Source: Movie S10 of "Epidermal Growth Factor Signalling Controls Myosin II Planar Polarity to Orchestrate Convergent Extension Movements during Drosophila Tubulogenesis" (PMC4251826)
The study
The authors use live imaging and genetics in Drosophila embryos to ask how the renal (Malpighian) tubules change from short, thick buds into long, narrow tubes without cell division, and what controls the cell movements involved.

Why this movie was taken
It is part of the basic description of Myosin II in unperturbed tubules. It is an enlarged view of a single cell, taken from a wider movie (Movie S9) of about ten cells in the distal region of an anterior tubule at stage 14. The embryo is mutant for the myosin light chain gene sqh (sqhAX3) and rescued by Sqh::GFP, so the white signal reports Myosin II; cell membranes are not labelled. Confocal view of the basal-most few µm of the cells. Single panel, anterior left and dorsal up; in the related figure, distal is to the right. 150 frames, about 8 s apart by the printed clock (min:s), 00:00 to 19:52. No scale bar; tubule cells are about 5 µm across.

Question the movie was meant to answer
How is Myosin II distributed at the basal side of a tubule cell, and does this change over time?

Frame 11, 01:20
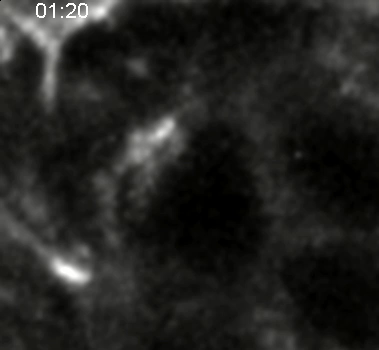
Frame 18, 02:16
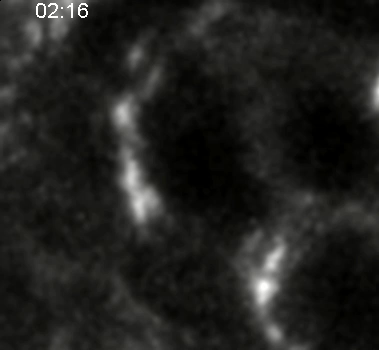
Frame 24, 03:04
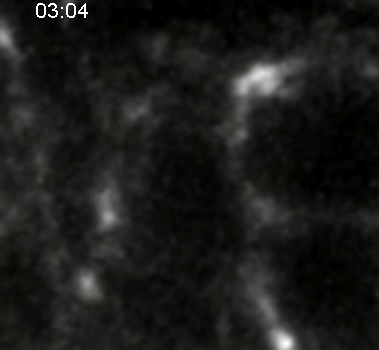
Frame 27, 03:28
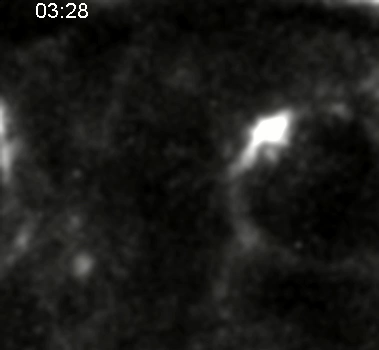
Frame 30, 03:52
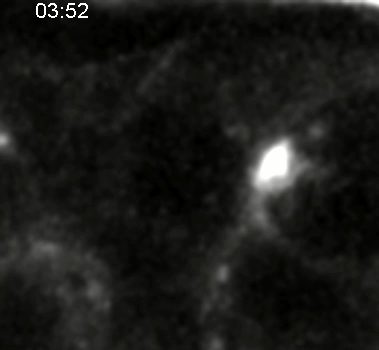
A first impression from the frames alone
Basal Myosin II pulses in crescents that recur on the proximal side of several cells. Seen: loose strands or mesh become a crescent or dense focus and vanish within about one to three minutes. This happens repeatedly on the proximal side of a dark interior: central cell 02:16, 06:16, 09:36 and 12:56; dorsal-distal cell 03:28 and 08:24; ventral-distal cell 02:48, 05:52 and 11:28; again 15:12 and 15:52. Matching crescents on distal sides are not evident in these cells. Inference: motor recruitment is planar polarised at the basal cortex, so each cell pulls from one side only. This differs from enrichment shared along a whole class of contacts, as known in the fly germband, and could bias circumferential neighbour exchange. Edge ownership is inferred, because membranes are unlabelled.

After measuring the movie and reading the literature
Motor-protein pulses favour one side of kidney-tube cells
Cells of the growing fly kidney tube repeatedly gather the motor protein Myosin II at their base, more often on the side facing the gut end than on the other sides; this is real but is the main result the source paper already reports.

The finding is real as a bias, and it is the source paper's main result. Two limits come first: the main movie has no membranes, so which cell owns each crescent cannot be tested in it, and nothing I measured tests force or neighbour exchange.

Seen. At the base of distal tubule cells, Myosin II gathers as strands, condenses into a crescent and then a focus, and vanishes. Every pulse the first reader named is there. Linked events for named pulses last up to about 70-100 s; the detector's median is only 40 s because it breaks pulses up.

One-sidedness. A crescent lining a proximal cortex should be concave toward distal. Among the brightest upright events, 23 of 29 in S10 and 39 of 50 in S9 are. With weak events S10 falls to 31 of 49, not significant; the two movies show one embryo. A side-darkness score gave no support, with the opposite sign in S9, and one S9 comparison with horizontal events was biased too. About a fifth to a third of events curve the other way, so 'one side only' is too strong.

Ownership. In mosaic movie S11 I tracked one contact between a labelled proximal cell and an unlabelled distal one. During one pulse (f8-13) Myosin II lay on the distal cell's side in 6 of 6 frames, by more than the channel misregistration. Later episodes are near zero or small, and f39-40 point the other way. A second contact is resolved before but not during its pulse. In S14, one cell is brightest proximally in some frames, but ventrally or distally in others. So one pulse is clearly assigned; the rest is inference. The EGFR-DN movie shows no bias (6 of 21), a weak control because its axis differs.

The paper. It reports 49 of 61 pulses proximal, with 12 moving medially or distally, loss under EGFR-DN, and a small mean circumferential shortening. Figure 5D' is this very cell. Figure 7 draws the model, Figure 4 a proximally enriched Slam-HA clone, Figure S3 the damped shape changes after perturbation, Figure S4 the missing crescents in the proximal tubule. Figure S2 finds no clear pulse-shape link in single cells, so the causal step rests on averages and perturbations.

Nearest other paper opened: germband Myosin II also becomes unipolar, but at junctions and not as basal pulses. This softens the reader's contrast. Nothing new remains beyond the one-pulse assignment.

Verdict: observation confirmed with a minority of exceptions; polarity bias supported, 'one side only' and pulling not shown; already in the source paper.

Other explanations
1. Crescents belong to the distal cortex of the next, more proximal cell. Against: curvature; S11 f8-13, 6 of 6 frames. For: f39-40 offsets, 21-37% of S10 events curved the other way, S10 unlabelled. About 4%.
2. Both sides of a proximo-distal contact are enriched. Against: same S11 pulse; single-cell Slam-HA clone enriched proximally only (Slam is a proxy). For: coincident peaks in S11 f13-15 and f34-36. About 5%.
3. Tilt, focus or drift exposes one side. Against: neighbours pulse at different times and mesh condenses to a focus. For: shifts and rising background. About 2%.
4. Overlying muscle or blood cells. Against: signal follows cell outlines. It explains the bright dorsal band, masked in S9 but not wholly in S10. About 1%.

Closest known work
PMC4251826 (source, opened): same finding, movie and cell; nothing of the phenomenon is left as new. PMC4915814 (opened at passages): Drosophila germband Myosin II goes from bipolar to unipolar. Same one-sided enrichment during intercalation; differs in being junctional, tied to stripe boundaries and not basal pulses. It qualifies the reader's 'shared contacts' contrast. Not opened, abstract openings only: PMC5589913 (Rab35 monopolarity), PMC4682055 (left-right biased junction remodelling), PMC3898071 (tip-cell anchors).

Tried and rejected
Side-darkness score: null in S10, opposite sign in S9; set aside because both sides of a shared contact are dark interiors, but it does count as a measurement not supporting the reading. Low-threshold S10 curvature: 31/49, not significant. S12 curvature 6/21 (p=0.08): no proximal bias on the image axis, but its tubule is oriented differently and the movie bleaches, so it is a weak control; the absence of crescents there is by eye and by the paper. Single-line S11 profiles were replaced at the first contact by tracked profiles in all 51 frames, which narrowed the claim to one clear pulse. S14 sectors: mixed; frames there are repeated in threes. S15: by eye only.

